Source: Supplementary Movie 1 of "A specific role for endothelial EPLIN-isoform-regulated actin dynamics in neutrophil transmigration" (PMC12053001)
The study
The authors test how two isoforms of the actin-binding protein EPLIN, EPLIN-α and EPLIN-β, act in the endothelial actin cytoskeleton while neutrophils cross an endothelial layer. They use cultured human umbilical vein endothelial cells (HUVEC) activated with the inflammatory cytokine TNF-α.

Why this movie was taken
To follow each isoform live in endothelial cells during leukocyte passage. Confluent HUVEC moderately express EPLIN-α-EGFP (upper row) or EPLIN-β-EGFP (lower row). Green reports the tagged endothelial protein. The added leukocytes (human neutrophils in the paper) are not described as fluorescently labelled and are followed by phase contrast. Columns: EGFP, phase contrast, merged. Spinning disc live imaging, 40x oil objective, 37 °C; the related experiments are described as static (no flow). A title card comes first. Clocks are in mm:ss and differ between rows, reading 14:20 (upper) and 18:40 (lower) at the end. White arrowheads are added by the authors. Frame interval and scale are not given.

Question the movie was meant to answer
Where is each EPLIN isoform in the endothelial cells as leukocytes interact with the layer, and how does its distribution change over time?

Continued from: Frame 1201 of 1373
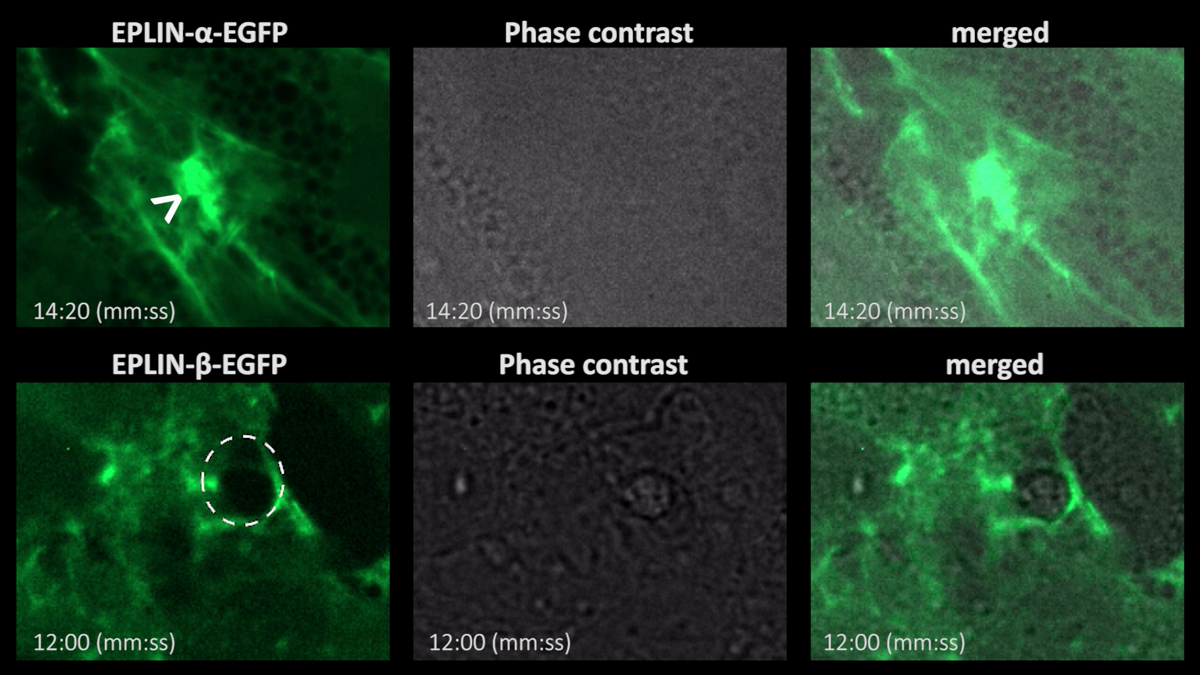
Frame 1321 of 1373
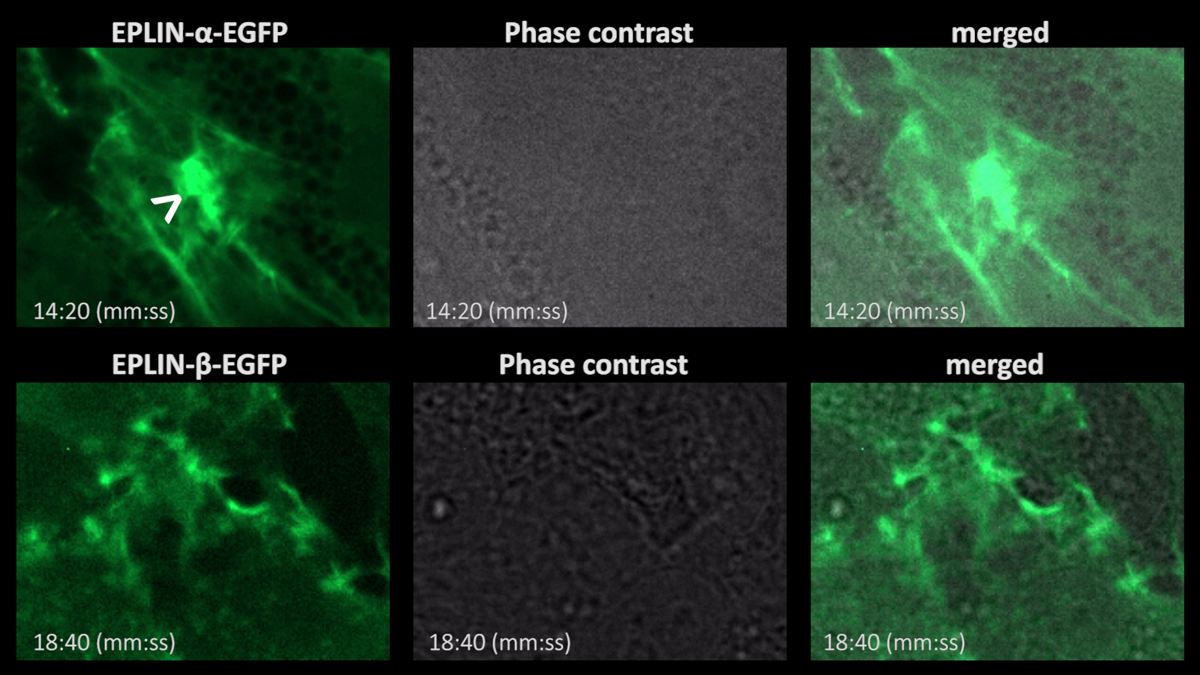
In the β layer, the endothelium narrows the pore to a small gap, then stalls before sealing it. The opening shrinks steadily to about a sixth of its widest area by 16:00, but gets no smaller from then to 18:40, only flattening, and its centre stays without EPLIN-β. The leukocyte body leaves as narrowing ends: a compact profile still fills the pore at 15:40 and only faint traces remain from 16:00. By 18:40 a thin V-shaped contour reaches past the gap, which would fit a neutrophil spreading beneath the layer, although an endothelial edge or focus change could look similar.

EPLIN-β shifts around the rim rather than forming a lasting ring: it thickens into a crescent on the side away from the neighbouring border patch at about 14:20–15:20, weakens by 17:20, and ends as a sharp arc along one edge. This probably marks actin remodelling at the rim. The bundle beside the pore becomes wavy and ragged, which weakens the tension-cable idea. The neighbouring border patch gathers into knots, then a chain leading to the gap. Unlike EPLIN-α, EPLIN-β forms no dense central focus here, but closure is also less complete. The α row remains held.

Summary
TNF-α-activated endothelium lets a leukocyte through a local opening, then remodels its actin to close it. EPLIN-EGFP shows where each isoform gathers during this, not actin or force directly.

In the α layer, EPLIN-α first lines long bundles along a probable cell–cell border. A leukocyte reaches them by 00:20 and sits in an open pore by 01:00. The endothelium narrows the pore from about 03:20 to a slit by 06:00, while EPLIN-α accumulates around it; the pore's interior reaches cytoplasmic signal by 07:20. An EPLIN-poor patch grows beside the pore, moves along and across the border and leaves by 12:00, probably the leukocyte crawling beneath the layer. EPLIN-α forms a dense focus with radiating bundles by 11:40–12:00, which loosens into knots by 14:00. The final 14:20 image repeats that of 11:40.

In the β layer, EPLIN-β starts in ragged border patches. By 01:00 it thinly and unevenly lines a leukocyte-filled pore, which widens by 06:20 and then narrows. The leukocyte's rounded body leaves the opening between 15:40 and 16:00. Narrowing stalls then, and at 18:40 a flattened gap remains, edged by an EPLIN-β arc, with the neighbouring patches in a knotted chain.

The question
The movie answers this partly. Both isoforms border the passage pore, so neither is exclusive to it. EPLIN-α moves from border bundles (frame 337, 00:20) to a thickening rim (frame 505, 06:00), then a compact focus (frame 685, 12:00) that breaks into knots (frame 745, 14:00). EPLIN-β moves from border patches (frame 337, 00:00) to a thin, segmented rim (frame 1117, 06:20), then a local arc beside a still-open gap (frame 1321, 18:40).

One event per isoform, overexpression, no actin label and unequal closure prevent a firm isoform comparison. Around the α pore the signal rises overall, yet recruitment is not fully separated from crowding of bundles, and phase contrast does not prove leukocyte depth.

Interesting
First, EPLIN-α is densest about four minutes after the pore seems covered, then begins to loosen. It may be a temporary contractile scar, or a brake on Arp2/3-driven protrusions once they have closed the gap, since earlier work places EPLIN-α beside branched actin (PMC8301816). The timing is clear; the function is a guess. Myosin, Arp2/3 and F-actin co-imaging, laser cutting of the radiating bundles, and leak assays with and without EPLIN-α would test it.

Second, the β pore stays occupied for about 15 minutes, the α pore for about five; neutrophil passage averages two minutes elsewhere (PMC4737874). EPLIN-β stabilises stress fibres (PMC8301816), so a rim slow to remodel is possible, but a slower leukocyte is just as plausible. My confidence in an isoform effect is low. Many timed events, in cells with matched expression and with isoform-specific knockdown and rescue, would tell.

Third, EPLIN-β remodels beyond the rim: border patches become a chain leading to the gap, and a second small dark space lies beside another patch late in the movie. Passage may loosen neighbouring junctions, or the border may simply remodel on its own. The rearrangement is clear, its cause uncertain. Live VE-cadherin imaging of crossed and uncrossed borders, with a permeability tracer, would separate these.

